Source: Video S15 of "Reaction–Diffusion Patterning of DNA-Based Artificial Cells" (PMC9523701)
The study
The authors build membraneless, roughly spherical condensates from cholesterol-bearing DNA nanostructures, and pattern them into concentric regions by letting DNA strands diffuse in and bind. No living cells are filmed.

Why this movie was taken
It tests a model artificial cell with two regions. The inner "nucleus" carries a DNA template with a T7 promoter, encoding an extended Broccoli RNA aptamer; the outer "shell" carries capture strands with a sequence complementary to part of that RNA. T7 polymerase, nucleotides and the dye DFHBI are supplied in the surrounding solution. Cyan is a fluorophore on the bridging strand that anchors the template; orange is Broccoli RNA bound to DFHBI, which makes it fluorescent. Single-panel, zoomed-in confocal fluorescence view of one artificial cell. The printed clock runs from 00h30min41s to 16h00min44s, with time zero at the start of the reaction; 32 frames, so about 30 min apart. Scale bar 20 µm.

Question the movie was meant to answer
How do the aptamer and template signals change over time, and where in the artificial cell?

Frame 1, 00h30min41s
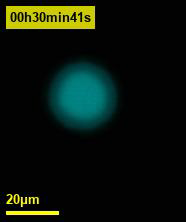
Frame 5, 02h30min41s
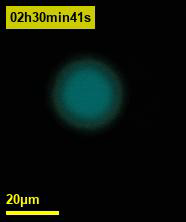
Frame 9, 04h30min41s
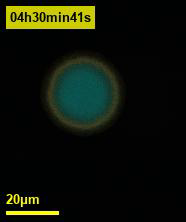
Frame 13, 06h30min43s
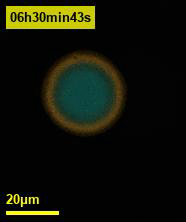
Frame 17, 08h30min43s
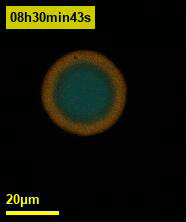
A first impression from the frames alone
RNA product fills the shell from the inside outward as a slow loading front. Frames: Broccoli first appears as a weak ring just outside the nucleus (about 1.5-2 h), becomes a distinct band peaking near 25 µm across (4.5 h), shifts to about 27 µm (6.5 h), and reaches a sharp margin near 32 µm by 8.5 h, while the nucleus keeps roughly its width. The inner shell levels off before the outermost part doubles. Established: strong binding to fixed sites slows a diffusing species into a front that advances as sites fill. Inference: RNA supplied from the nucleus fills near capture strands first. The front covers only about 3-4 µm of radius in about 6 h, far slower than expected for unhindered RNA diffusion, so it is probably limited by RNA supply and binding. Polymerase, nucleotides and DFHBI all enter from outside, so a limit set by any of them arriving in the shell should favour the edge first, the opposite order.

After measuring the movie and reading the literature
RNA fills the artificial cell's shell inside-out
RNA made in the core of a DNA-based artificial cell fills its surrounding shell from the inside outward over several hours; this was seen in all four cells measured, but it is exactly what the authors report, plot and control for.

These artificial cells are solid DNA gels with a core that carries a T7 template and a shell that carries strands able to catch the RNA product. The first reader saw the RNA signal fill the shell from the core outward. That is correct in 4 of 4 cells measured. In the filmed cell the ring starts next to the core at about 2 h, and the time to reach half its local maximum climbs from 4 h at 12 µm to 7 h near 15.5 µm. At 4.5 h the inner shell is three-quarters full and the outer shell 16% full, so the front is gradual, not sharp. The core keeps its size and bleaches, the bright-field outline shows no trend, and nothing saturates. The half-maximum front takes about 3 h, not 6. When a DNA strand comes from solution instead, in S2, the same measurement gives the opposite order.

The cause is not tested by these movies; it rests on the paper's controls and on inference. RNA leaves the core and is caught by the nearest free strands. Total shell signal rises almost linearly in 4 of 4 cells after a lag, and stops when the front meets the edge. A straight line fits six to nine times better than the square-root law that slow diffusion would approach, which favours a steady supply filling fixed sites. Against that, the position of the front fits a diffusion law slightly better in 3 of 4 cells, so diffusion through the filled shell may contribute. One step of the first reader's argument fails: a shortage of polymerase or nucleotides would not light the outer edge first, because the template is only in the core. Only a shortage of the dye would.

None of the finding is new. The paper states that the signal builds up 'from the inside out', marks the front with an arrow in Fig. 4d, shows six more maps in Fig. S16, and in Fig. S17 does the experiment that could have refuted it: RNA made in solution enters from the outside in, faster with more template. Bulk controls place synthesis in the core. The nearest other work, capture fronts around surface DNA brushes whose speed depends on gene density, is PMC8023806. What I did not find stated is the near-linear filling per cell, a small and expected re-analysis. The finding is real, mostly explained and already published in the source, so its interest is low.

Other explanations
1. Swelling or focus drift: bright-field radius has no trend, within about 1 µm scatter, in the one cell that has it; authors report no physical change. About 1%. 
2. RNA from solution or displaced template: predicts edge-first as in S17; S19 supernatants silent. About 1%. 
3. Fewer or slower outer sites: the outer shell reaches full signal by about 8.5 h, and S17 condensates load their outer edge first. No capture-strand map exists for these cells. About 3%. 
4. Diffusion of RNA through the already filled shell sets the pace: squared front law fits slightly better in 3 of 4 cells, but the square-root law for total signal fails in 4 of 4. 15-20%, or a minor contributor. 
5. DFHBI entry limit: predicts edge-first, not seen. About 1%. 
6. Polymerase or nucleotide entry limits production in the nucleus: compatible with the order and perhaps the lag; it is a form of supply limit and is not excluded. 
7. Display scaling, bleed-through, saturation: orange rises at a different radius from the fading cyan and nothing saturates. About 1%.

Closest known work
PMC9523701 (source, opened): same movie, same front, same explanation, plus the solution-supply control; I did not find an explicit supply-limit analysis. 
PMC8023806 (opened in passages): nearest other paper. DNA brushes make RNA and protein that spread over surface capture antibodies; front speed depends on gene density. Same principle of localised source and capture sites; differs in flat geometry and scale of hundreds of µm. 
PMC12423304 (opened in passages): DNA protonuclei where transcription product appears edge to centre because of nucleotide and polymerase uptake; shows what entry limitation does when template fills the core. 
PMC11567899, PMC11289419 (search openings only): co-transcribed RNA condensates, no capture shell.
LEFT AS NEW: only the near-linear filling of the shell per cell (4 of 4 measured).

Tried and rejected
Front shape as a test of supply against diffusion: both laws fit, so rejected. Total signal as a test: line beats square root in 4 of 4. Swelling: no trend in bright-field radius. Method check for the opposite order: in S2 half-times run from under 3 min at the edge to 36 min at the centre (the two bins outside the cell are meaningless). Late-frame values from the cropped main movie discarded because printed text entered the mask. Three literature searches found no independent report of this exact geometry.

